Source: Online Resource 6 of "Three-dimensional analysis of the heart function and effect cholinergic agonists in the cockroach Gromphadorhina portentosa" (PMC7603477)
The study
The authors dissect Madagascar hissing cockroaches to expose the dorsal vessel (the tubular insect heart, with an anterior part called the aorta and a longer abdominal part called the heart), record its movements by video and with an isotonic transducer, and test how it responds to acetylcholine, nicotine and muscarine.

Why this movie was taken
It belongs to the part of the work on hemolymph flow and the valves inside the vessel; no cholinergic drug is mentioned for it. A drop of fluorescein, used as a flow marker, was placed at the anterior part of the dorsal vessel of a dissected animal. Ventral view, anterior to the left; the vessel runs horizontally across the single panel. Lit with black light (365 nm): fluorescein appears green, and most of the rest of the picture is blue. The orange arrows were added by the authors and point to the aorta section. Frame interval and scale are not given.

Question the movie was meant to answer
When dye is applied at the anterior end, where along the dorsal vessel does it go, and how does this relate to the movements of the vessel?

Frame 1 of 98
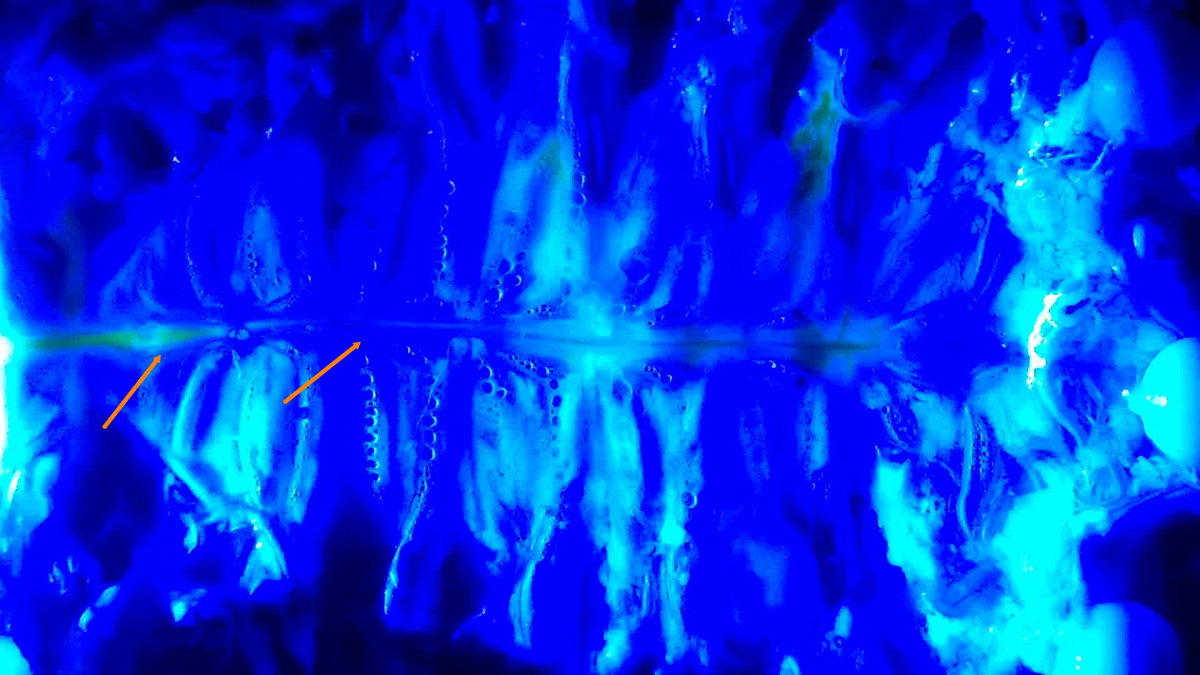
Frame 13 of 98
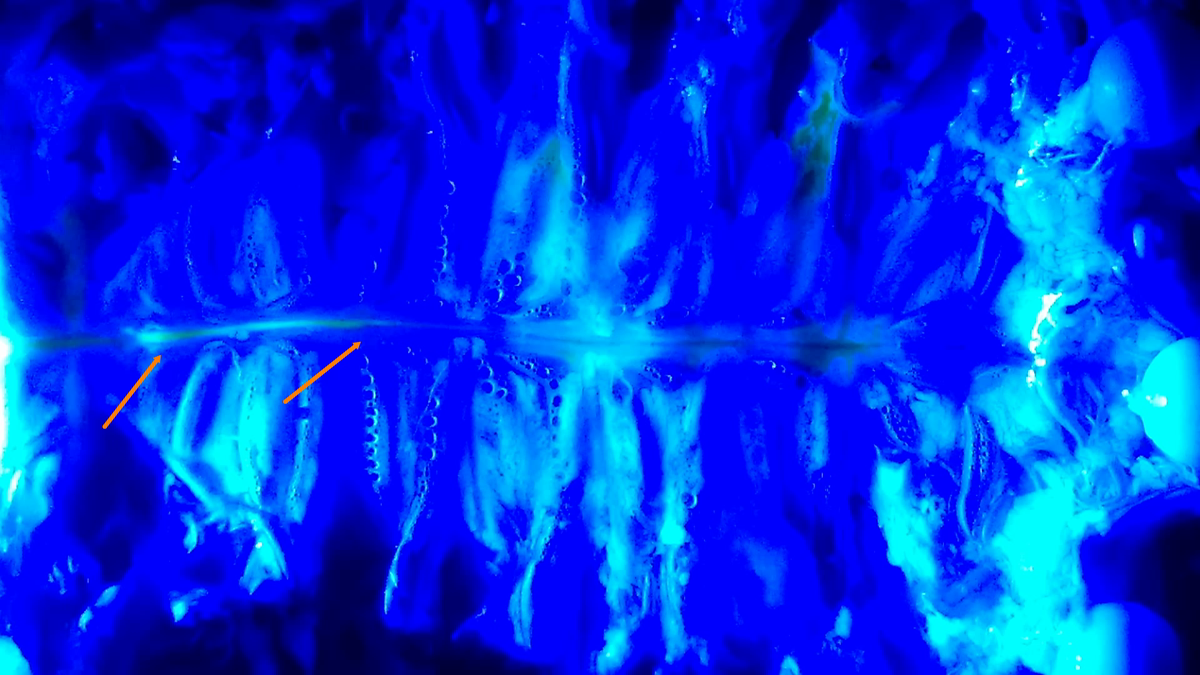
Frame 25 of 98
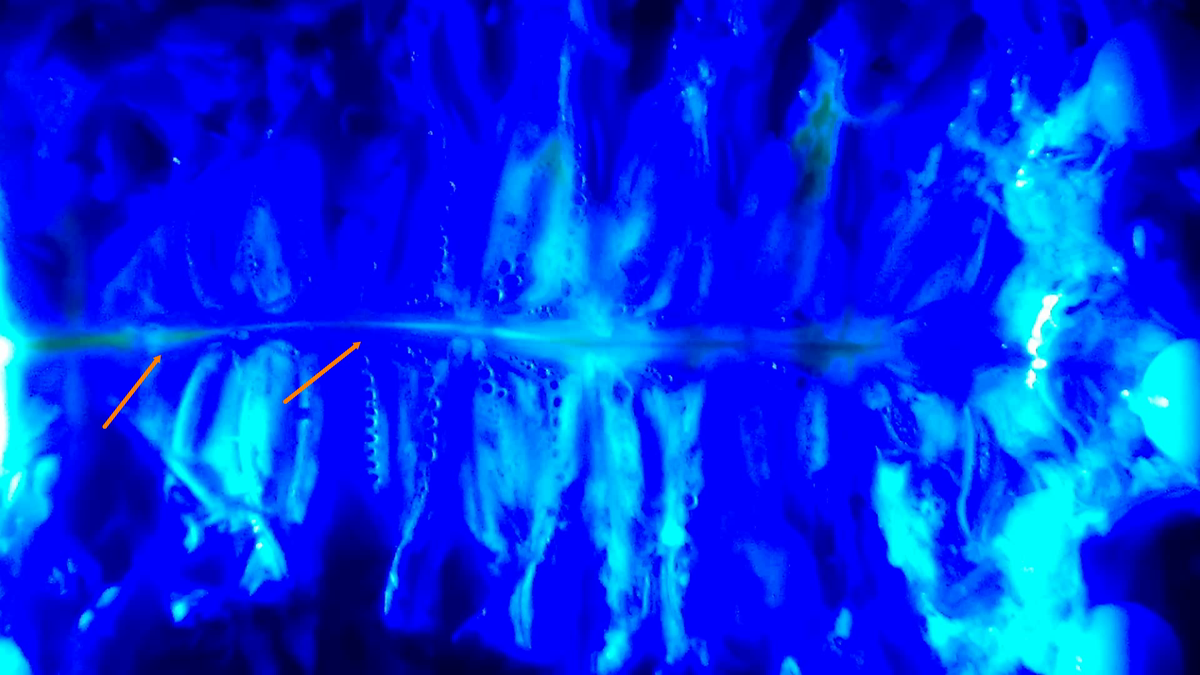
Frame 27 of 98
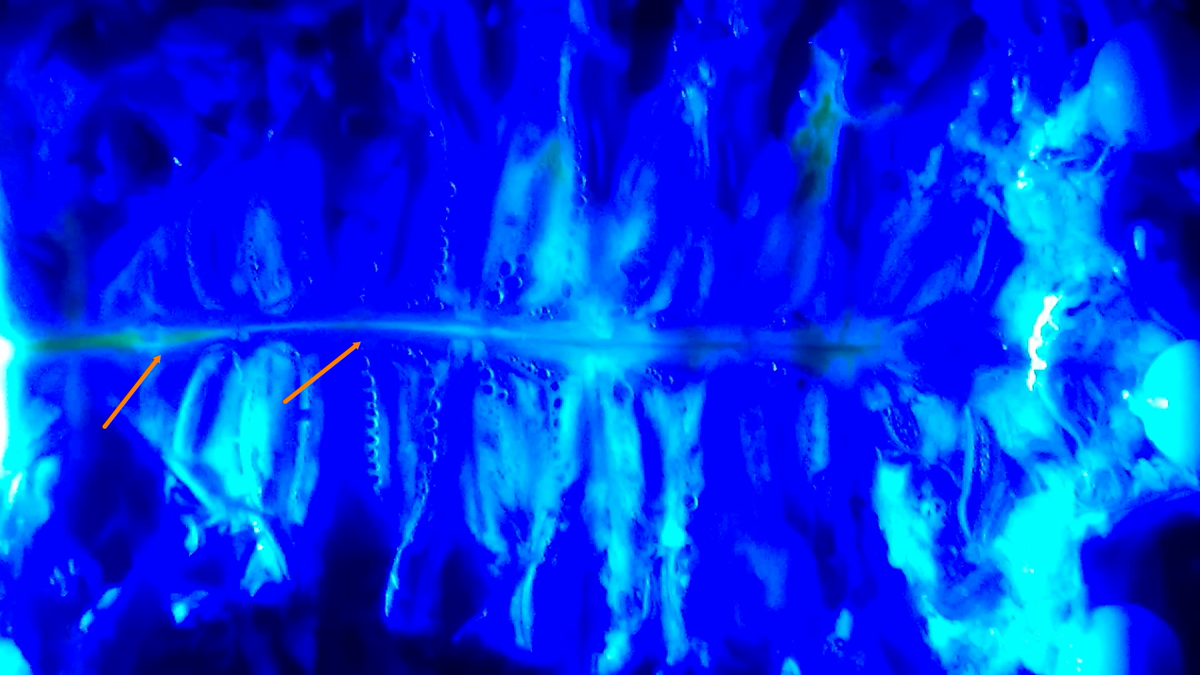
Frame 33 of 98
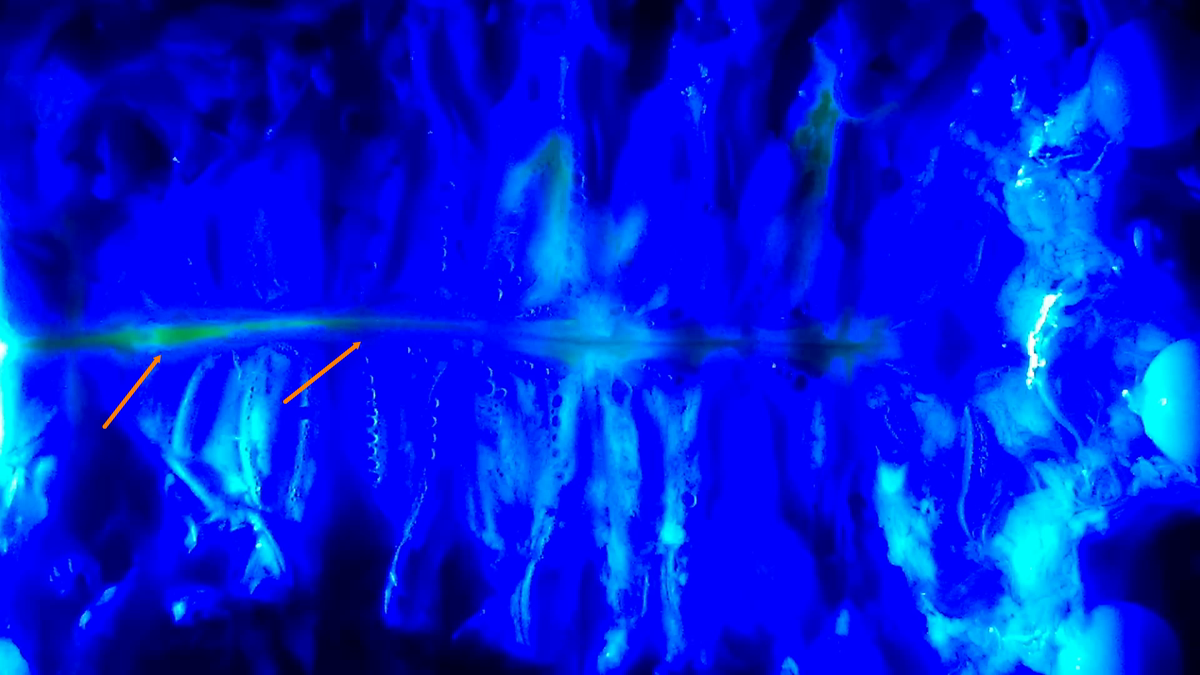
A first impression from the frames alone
The two aortic stretches exchange dye in antiphase: the front brightens whenever the part behind it narrows. Seen: during frames 1-17 the column behind the first arrow lengthens while the stretch ahead of it fades. By frames 22-25 the column is thin and the front is strong again. In frames 31-50 the column is stout and the front is weak. In frames 61-83 the column collapses to a thread while the front becomes strong and wide. By frames 91-97 the thread thickens and the front fades. The pattern holds for about two and a half cycles and is not explained by the stepwise dimming, which affects everything in the same direction. Inference: the notes treat each strong front as a new slug drawn from the drop. Part of it could instead be dye pushed forward, in the normal direction, as the aorta contracts. The aorta would then move fluid to and fro, squeezing toward both ends and refilling from the head end, rather than simply pumping backward. At frame 25 a paler gap lies at the first arrow while dye is strong nearer the head, which favours fresh loading for that cycle. At frames 53-61 the node at the arrow is already bright before the stretch ahead recovers, which leaves forward ejection open for the later one.

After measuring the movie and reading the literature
Dye moves both ways in an opened aorta
In one opened cockroach the front of the aorta refilled with dye from the head end rather than from the narrowing part behind it, but dye that had reached the far end of the aorta came back toward the head once, so movement in this preparation was not one-way.

An insect heart is expected to push hemolymph toward the head. Here dye was laid at the head end of an opened cockroach, and the first reader asked whether the front of the aorta brightens because the part behind squeezes dye forward.

What speaks against the claim comes first. The two stretches are not in fixed antiphase: correlation over the movie is +0.29 and only 54% of 48 steps are opposite. Both dim together in frames 7-17 and 73-89. The direct tests, beads and a washed-away drop, cannot be run on this movie.

The link is nevertheless partly real. In 2 of 2 recoveries the front rises while the aorta behind it falls. Where does that dye come from? In both, the first rise is at the head end, and a gap darker than either side lies between front and bright node. In the first recovery the brightening moves steadily tailward. In the second the middle of the front is not ordered, so a full head-to-tail sequence holds for 1 of 2. Reloading from the head remains the better account of the front; ejection into it is about 10%.

The wider idea, that fluid goes to and fro, fares better than my first draft allowed. In frames 1-15 the filling edge runs tailward. Then, with exposure still steady to frame 27, the head-most edge of bright dye behind the second arrow runs headward from x=454 to 375 in frames 17-29, visible in the pictures. This happened once; no such edge is seen in frames 61-97. Progressive opening of the tube could imitate it, and the tube does widen there, but the local signal more than triples while dye further back then falls.

The two collapses differ. The first moves tailward. The second begins near x=245 and reaches both the node and the far end later, as squeezing toward both ends would. The node brightens then, so some dye may be pushed headward as far as the gap. Finally, the last refill starts in the middle of the aorta, with no visible slug from the front.

Seen: brightness edges and their order. Untested: valve, contraction force and true fluid flow. All of this is 1 animal, about two cycles; 0 of 2 other movies could test it.

The paper reports dye entering the aorta and argues for one-way flow. To-and-fro flow is known in a grasshopper heart and retrograde flow in dissected fly larvae. What is left as new is a probable cockroach aorta case in an opened preparation, which may not describe the intact animal.

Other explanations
1. Forward ejection into the front: about 10%. For: second collapse reaches the node end last, as if moving headward; node rises raw 82→106 in frames 55-67 while the stretch behind thins; r -0.67 in steps. Against: head-end start 2 of 2; gap dark 2 of 2; in refill 1 the node falls 162→136 in frames 23-25 while the front rises.

2. Headward push into the node only, stopped at the gap: about 40%. For: the same node and collapse data, 1 of 2 collapses. Against: the first collapse is tailward; node could be dilating or coming into focus.

3. The headward return is tube opening, revealing faint dye, not flow: about 35%. For: width at x=420 doubles (6→11-12, frames 23-27). Against: x=440 reaches 102 where it was 28 at frame 17, and dye further back then drops.

4. Train of tailward slugs only (my earlier reading): about 10%. It fits frames 1-17 but not 17-29, the second collapse or frames 89-97.

5. Front breathes back into the drop in frames 73-89: possible, about 25%. The front falls 58→22 with no visible fill behind it; half-fall is nearly simultaneous, so direction is not measured.

6. Exposure or stray light as the whole cause: under 5%. Off-axis tissue near the drop does not follow the front.

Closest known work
Nearest: PMC2672055 (opened, passages), grasshopper heart with microbubbles: intermittent backflow and oscillation with no net transport. Same: to-and-fro movement in a dorsal vessel. Differs: abdominal heart, intact animal, tracers. Left as new: a likely case in a cockroach aorta, opened and with its head end under dye, 1 animal.

PMC7603477 (opened): same movie, head-end filling reported; to-and-fro not described.
PMC11925464 (opened, passages): periodic retrograde flow in dissected Drosophila larvae. Same: backward flow in an opened preparation. Differs: fly larva.
PMC6121077 (opened, passages): mosquito aorta contracts forward only and carries no flow in retrograde periods. Contrast.
PMC2944847 (opened, passages): mosquito heart alternates direction; its aorta is said not to propel hemolymph. Differs in organ and method.

Search was limited to abstracts in PubMed Central, six queries.

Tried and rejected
My first draft called the whole pattern a train of tailward slugs. Re-measuring at constant exposure rejected that: 1 of 2 collapses spreads both ways and the last refill starts in the middle. The earlier statement that collapse runs tailward rested on x>=210 and passed over the later half-falls at x=170-190 that were already in a check.

Zero-lag antiphase rejected. Lagged correlation (r -0.89) is not used: too few cycles. Exposure calibration leaves about 4 grey levels of error early, so timing uses raw values in frames 1-27 and 55-98. The dye balance cannot tell forward from backward loss. Kymographs of the two other movies were unusable; the first attempt ran out of memory.

